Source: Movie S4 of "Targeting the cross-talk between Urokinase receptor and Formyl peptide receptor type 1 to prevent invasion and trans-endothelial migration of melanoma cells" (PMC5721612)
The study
The authors work with cultured human melanoma cell lines and ask what the urokinase receptor (uPAR) and the formyl peptide receptor type 1 (FPR1) do in cell migration, matrix invasion and crossing of endothelial layers. They also test RI-3, a synthetic retro-inverso peptide designed to act on the uPAR-FPR1 interaction.

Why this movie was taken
It is the RI-3 condition of a wound-healing assay; a companion movie shows cells given diluent only. Confluent A375 cells, which express both receptors, were scratched with a sterile pipette tip in a 24-well plate and kept in growth medium with 10 nM RI-3 at 37 °C, 5% CO2. Single panel, grey-scale images from an inverted microscope, no fluorescent marker described. One field including the scratched path was scanned every 30 min for 24 h, as stated; the file has 42 frames, fewer than that implies, so exact start and end times are unsure. No clock or scale bar; original magnification given as 50×.

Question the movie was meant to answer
How do the cells and the scratched area behave over time in the presence of RI-3?

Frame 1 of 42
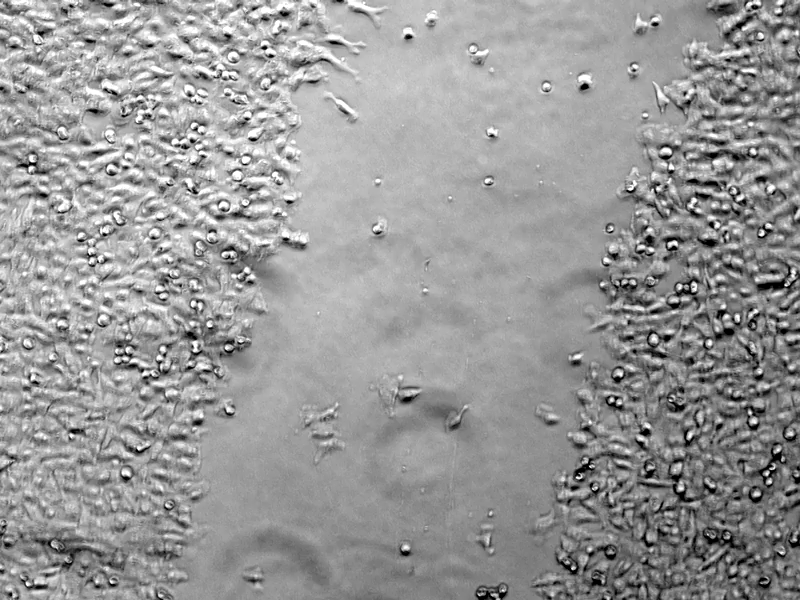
The two A375 melanoma sheets now face each other across a freshly opened, almost bare strip, and the cells at its margins have lost their neighbours on one side. That free space normally lets border cells extend actin-driven lamellipodia, grip the substrate through integrins and crawl inward, while cells behind follow and divide. Melanoma cells are usually only loosely joined, so they often move as elongated individuals rather than as a tight epithelial front.

From other work, uPAR is lipid-anchored with no cytoplasmic tail, so it needs partners to signal. One is FPR1, a G-protein-coupled receptor that an exposed uPAR segment can engage; uPAR, FPR1 and β1 integrins gather at the cell surface and together drive migration (PMC3897705). RI-3 occupies the same site on FPR1 without activating it (PMC6704176), so the test is whether 10 nM changes how the cells enter the gap.

At this point, the sheets are dense and their borders ragged, as expected after mechanical tearing. A few spindle-shaped cells at the upper left border already point into the gap, and small spread islands survive within it, probably missed by the tip. Round, refractile cells, many paired, dot both sheets; they may be mitotic, loosely attached or dying, which one frame cannot separate. Motility itself cannot yet be judged.

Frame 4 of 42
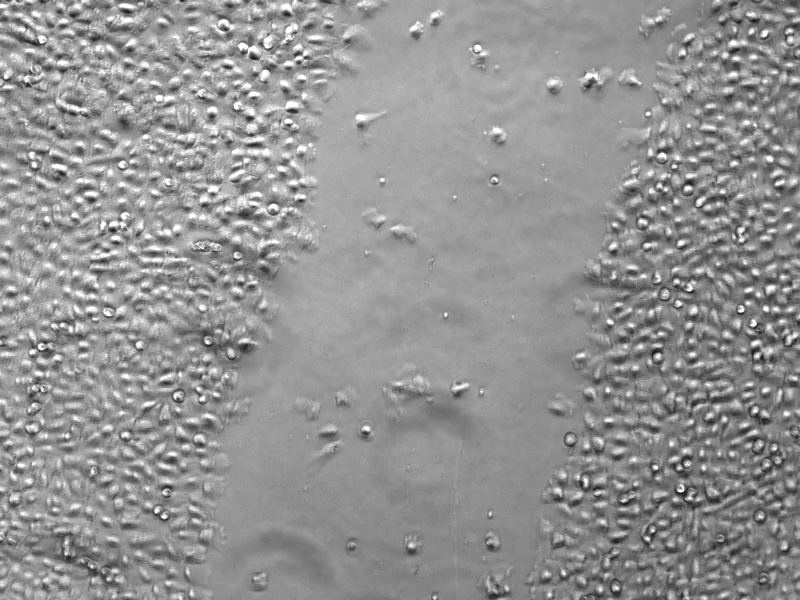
Both melanoma sheets have begun to close in on the gap, so 10 nM RI-3 has not stopped A375 cells from moving at this early stage. The gap has narrowed by only about 5%, less than a cell's width on each side, in small steps and largely as a connected margin, probably by lamellipodial crawling plus the spreading of crowded cells released on one side. The slender cells at the upper left border have shortened or been overtaken by the sheet. One spindle cell just clear of that border briefly widened its leading end, then shortened, with little net travel.

Inside the gap, several round cells have flattened into ruffled shapes, so these at least were alive and adhering. One has become a doublet and then two spread cells, most likely a division. Fewer refractile clusters remain on the sheets, probably through re-spreading or detachment, though part of their smoother look is a contrast change after the first frame. Whether this pace is slowed by RI-3 needs the diluent movie.

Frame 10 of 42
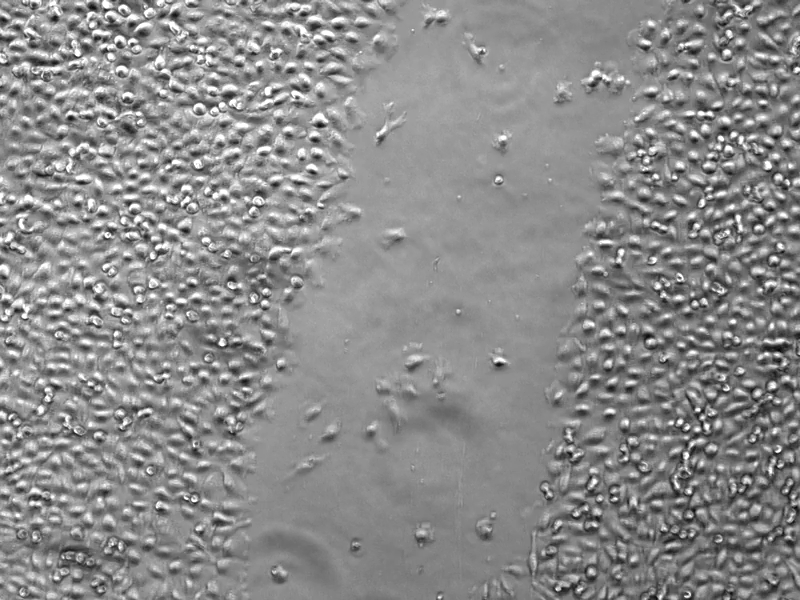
Both melanoma sheets keep closing the gap at a modest, fairly steady pace, each margin advancing by one to two cell widths. The upper left border is loosening: its cells now taper into the free space, as expected when protrusion pulls them away from weakly held neighbours. RI-3 has therefore not abolished adhesion, protrusion or crawling.

Isolated cells move without a shared direction. The central island scatters into single cells, and one neighbour crawls several cell lengths toward the right sheet. Another survivor turns back and joins the left margin. The free spindle cell repeatedly shortens, elongates and branches, yet only keeps pace with the border behind it, so its shape changes yield little net travel.

Refractile round cells, doublets and short chains are more numerous in both sheets, so their earlier decline did not last. Their frame-to-frame turnover suggests division, adding crowding behind the margins, though loosening or dying cells could look similar.

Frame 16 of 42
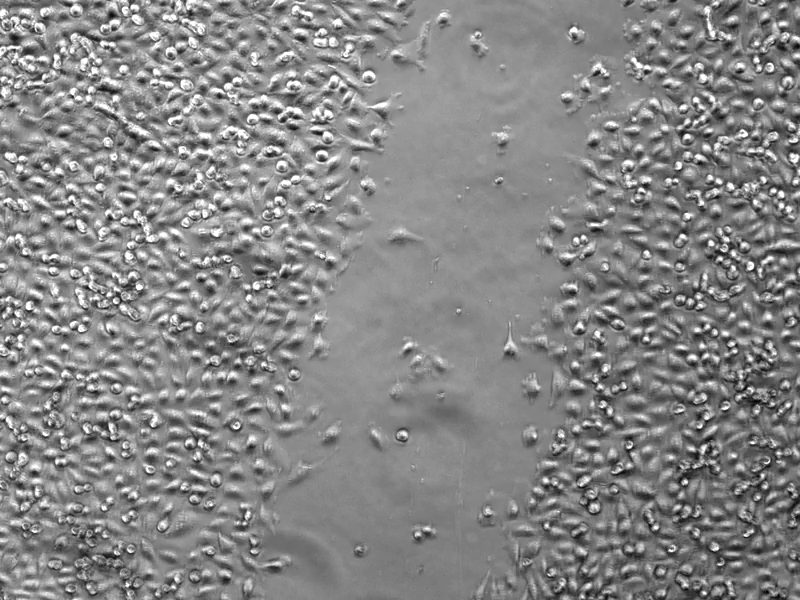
RI-3-treated A375 cells keep invading the gap at about the earlier pace or slightly faster: both margins gain roughly two cell widths at mid-height, but the upper right border barely advances. Individual left-border cells now lead with forked or fan-shaped protrusions, while a few spread cells step ahead of the lower right margin, so the front is loosening into individual crawlers. The free spindle cell has rejoined the left margin, which is also absorbing survivors.

Protrusion and travel remain separable. The lone cell nearest the right sheet draws out a long, thin process yet hardly moves, perhaps because it cannot settle on one front or release its adhesions.

In the central island, one cell rounds up, becomes a doublet and re-spreads as two, most likely a division. Within the sheets, refractile cells multiply, and one left-sheet cluster grows and persists over several frames. That outlasts typical mitotic rounding, so crowding, piling or loosening probably contributes alongside the proliferation I favoured earlier.

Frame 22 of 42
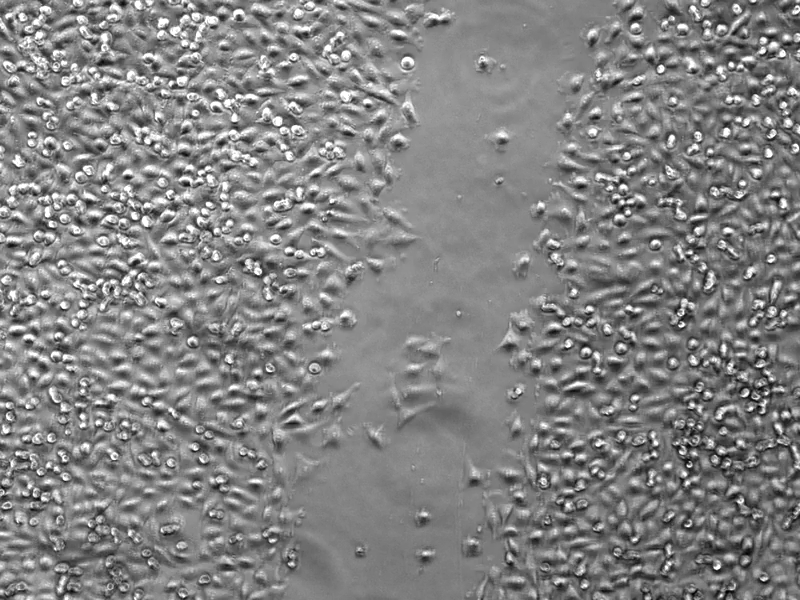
RI-3-treated A375 cells keep narrowing the gap, now by about a quarter over most of its length and less at its two ends. The upper right border is no longer stalled: loose round cells there give way to an advancing margin. Left border cells align into pointed files, and the sheet catches up with the lone cell at mid-height, which had barely travelled. Progress therefore still comes mostly from the sheets themselves, through crawling and pressure from crowding, with outlying cells incorporated as they are reached.

The lone cell near the right sheet retracts its long process, broadens and is met by neighbours, so it can withdraw a protrusion; persistent direction seems the weaker step. The central survivors spread and elongate into a loose, linked group. Just below, a round cell becomes a doublet and then flattens, and a round cell at the right border likewise becomes a doublet, both probably divisions.

The left-sheet refractile cluster persists while its members rearrange, favouring piled or loosened cells over mitosis alone. Motility clearly continues at 10 nM RI-3; any slowing needs the control.

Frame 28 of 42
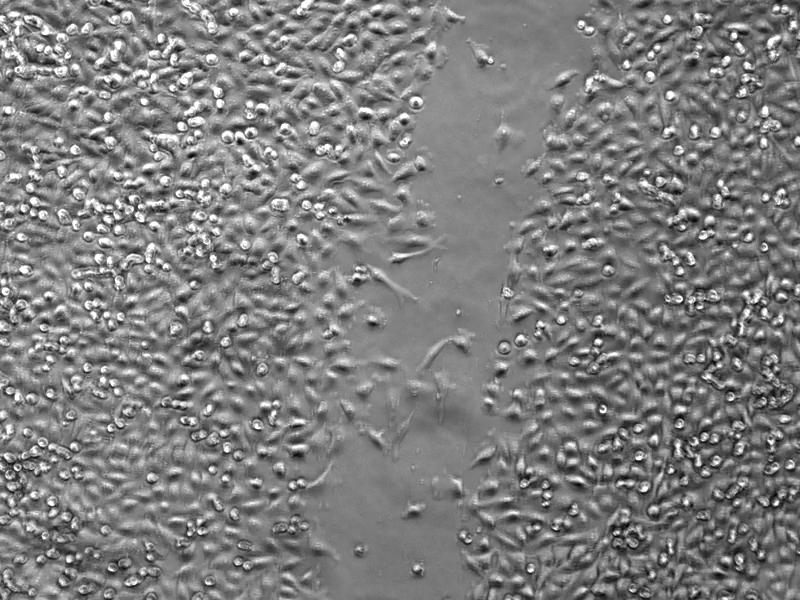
RI-3-treated A375 cells go on closing the gap, narrowing it by about a quarter along most of its length. Both sheets still contribute, and the mid-height left border again loosens: two cells stretch into long spindles angled into the gap, probably because protrusion at the front outpaces release of the rear. The left margin reaches the central survivors, which change from a loose cluster into strung-out cells. One of them elongates toward the right sheet, leaving only a few cell widths to cross, so the survivors act as stepping stones toward the first bridge. Low on the right border, one cell throws out a broad protrusion and steps ahead of its sheet.

The long-stalled survivors differ in behaviour. The two uppermost ones spread and taper, whereas a round cell low in the gap stays put, so adhesion and motility vary from cell to cell.

On both upper borders a round cell becomes a doublet within one frame, probably dividing right at the wound edge. Behind the margins, refractile chains persist and rearrange, still consistent with crowding or loosening plus division. Closure shows no arrest at 10 nM RI-3, but partial slowing remains untested here.

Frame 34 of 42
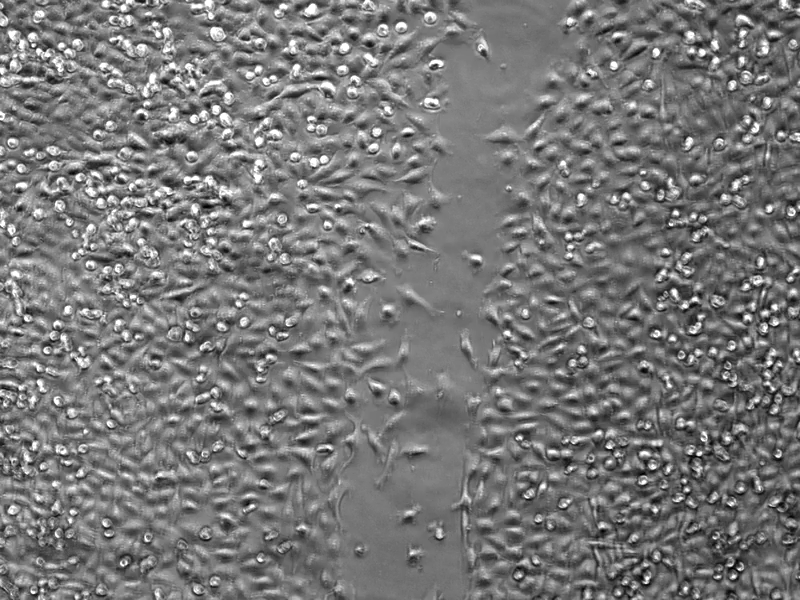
RI-3-treated A375 cells close the gap unevenly: it narrows by about a third in the upper half, where both sheets advance and the right takes in one long-stalled survivor, while the topmost survivor links up with the left border. At the bottom it narrows by only about a seventh. The right margin hardly moves there as a front, and its border cells stretch along the edge instead of into the gap. Cells aligned this way probably protrude mostly sideways, which could explain the slow advance, though edge tension or local substrate damage could contribute.

Single cells still leave that border. Two detach low down and move away from the right sheet into the gap, one of them starting from a pair of round cells at the edge, so the stalled front does not mean that its cells cannot crawl.

The bridge I anticipated has not formed: the elongated central survivor shortens, lets go of its companions and crawls almost to the right margin. At mid-height a left-border spindle extends a thin process nearly to a cell that has stepped out from the right sheet, then withdraws it, so contact across the wound remains unstable.

The left-sheet refractile cluster persists and rearranges. Motility therefore continues at 10 nM RI-3, and any partial slowing still needs the control.

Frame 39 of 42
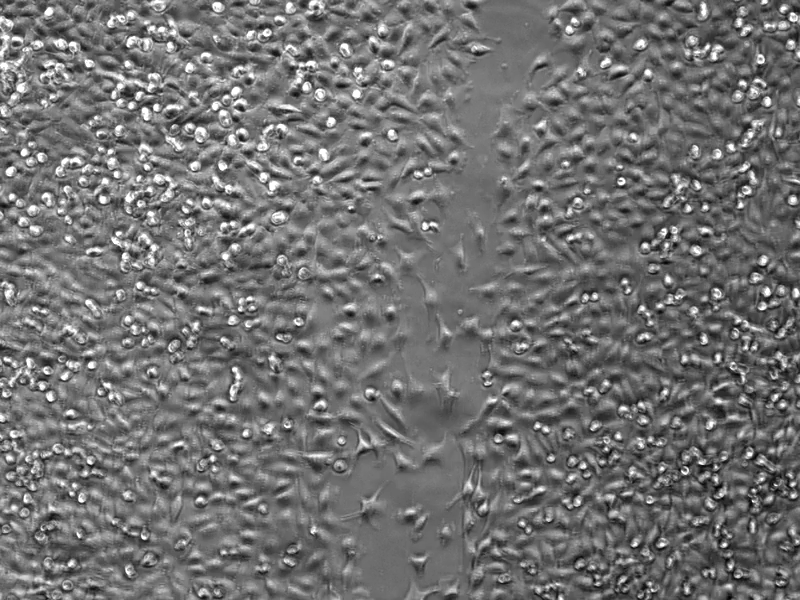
RI-3-treated A375 cells now bring the two sheets within about two cell widths of each other in the upper gap, which narrows by about two-fifths at its closest as both margins advance. The left border contributes more here than before, and its connected front suggests crawling backed by crowding.

Lower down, closure depends on individual cells. Elongated cells fan out from the left border while a right-border cell turns a process inward, so a loose string of cells nearly spans the wound. Just above, the margins scarcely approach each other and only scattered spindles occupy the space. Near the bottom, a left-border cell steps out and branches into a star shape, and a cell shed earlier by the right border comes apart as two. Many right-border cells still lie along the edge, consistent with poorly directed protrusion.

Round cells become doublets on the upper right, mid-height left and lower right borders, probably divisions. The topmost survivor, now on the left border, rounds up for about two frames and re-spreads; whether it divided is unclear. The left-sheet refractile cluster breaks into smaller groups, so piling there is reversible. Closure remains incomplete, but that alone does not show inhibition by RI-3.

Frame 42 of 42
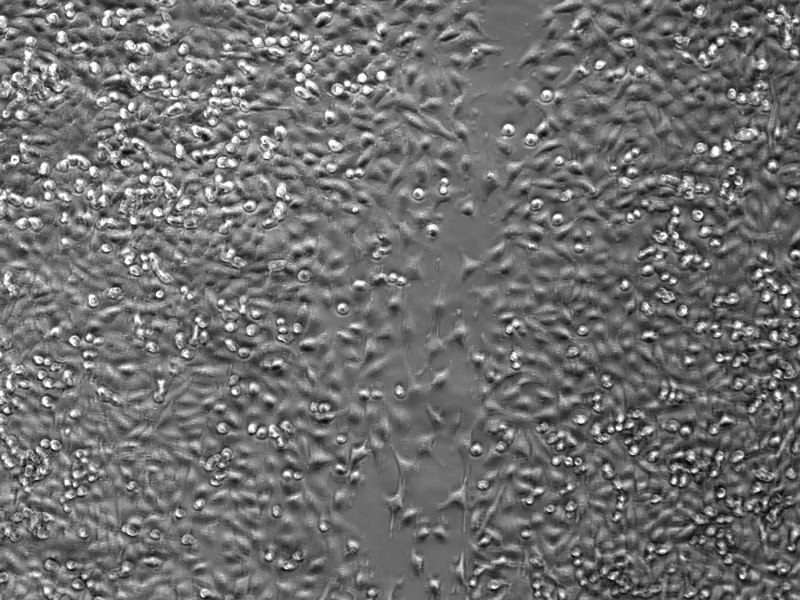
RI-3-treated A375 cells end the recording with the wound narrowed but not closed; roughly a sixth of the starting bare space remains. The upper sheets remain one to two cell widths apart, and cells nearer the top reach further across from both sides. Just as they come close, three cells at the upper right border round up in the last frame. This is probably mitotic entry or temporary loss of adhesion, and the movie stops before showing which.

The string of cells nearly spanning the lower wound does not join up: the right-border process is withdrawn and the elongated left cells shorten, again showing contacts that do not stabilise. The cells stay spaced across the gap, however, and divide the bare strip into separate pockets. Near the bottom, the star-shaped cell shifts toward the right and draws out long processes, while a right-border cell reaches inward.

Round cells near the left border become doublets, probably divisions, and the refractile cluster opens into chains, then shrinks. At 10 nM RI-3, motility and probably proliferation continue, so there is no complete block. In the diluent companion, which starts with a gap of the same width, cells are spread across the whole wound by this frame, which fits slower closure with RI-3 in this pair of fields.

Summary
A375 melanoma cells released on one side by the scratch crawl into the free space, while sheets crowded by probable divisions follow. If frames are 30 min apart, the movie covers about 20 h. By frame 10 (~4.5 h) the gap had lost about a sixth of its width, a little over one cell width per margin; surviving cells in the gap had spread and the upper left border was loosening. By frame 22 (~10.5 h) the gap was roughly half its starting width, with border cells tapering into files. Lone cells often extended and withdrew processes with little net travel, and were mostly overtaken by the sheets. By frame 34 (~16.5 h) closure was uneven: the upper gap was narrow, but the lower right margin had nearly stopped as a front, although single cells left it. At frame 42 (~20.5 h) the upper margins were one to two cell widths apart, bare pockets remained below, and about a sixth of the starting bare space was left. From other work, uPAR drives migration by gathering FPR1 and integrins (PMC3897705), and RI-3 is an FPR1 antagonist (PMC6704176); nothing here reports that signalling directly.

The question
With 10 nM RI-3, A375 cells kept migrating and substantially narrowed the wound, but did not close it by the last frame (frames 1, 10, 22, 34 and 42), so RI-3 did not abolish adhesion, protrusion, crawling or, probably, division. The diluent movie starts with an equally wide gap and closes faster: about 74%, 38% and 11% of its bare width is left at frames 10, 22 and 34, against about 83%, 53% and 28% with RI-3, and it is essentially covered by frame 42. Half-closure comes at about frame 19 with diluent and frame 24 with RI-3. This pair therefore supports partial slowing of closure by RI-3, not a block. It is one field each, and the comparison assumes the same frame interval. A separate untreated A375 movie, at lower magnification, started about as fast as diluent but levelled off with over a quarter of its gap still bare at its last frame (40), so fields vary and incomplete closure alone is not evidence of inhibition. Division and crowding also contribute, so closure is not a pure measure of migration; in sarcoma cells, even 10 µM RI-3 did not change proliferation (PMC5430962).

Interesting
1. Lower right border cells stretch along the wound and stall (frames 28 to 42) on a faint straight line already present in frame 1. The tip may have scored the plastic, so that a groove guides cells lengthwise; it does not stop them, since single cells cross into the gap (frames 27 to 34). The alignment is clear and the cause moderately likely. It could slow closure here independently of RI-3. Test: compare scratches with removable-insert gaps, and image the plastic surface.

2. Lone cells protrude repeatedly but travel little (frames 10 to 34), so persistence or rear release may limit them more than protrusion. Moderately sure of the behaviour, unsure of any link to RI-3: several survivors in the diluent gap also barely travel (its frames 14 to 22), although its borders shed more loose cells into the gap. Test: track sparse cells with diluent, RI-3 or FPR1 knockdown, with an actin or Rac reporter.

3. Refractile clusters build up and persist within the sheets (frames 16 to 34), then partly disperse. They may be piled, loosened, dividing or dying cells; persistence argues against mitosis alone. Diluent-treated sheets also carry refractile groups, so they are probably not an RI-3 effect. Sure of the clusters, unsure of the cause. Test: label nuclei, mitotic cells and dying cells in both conditions.

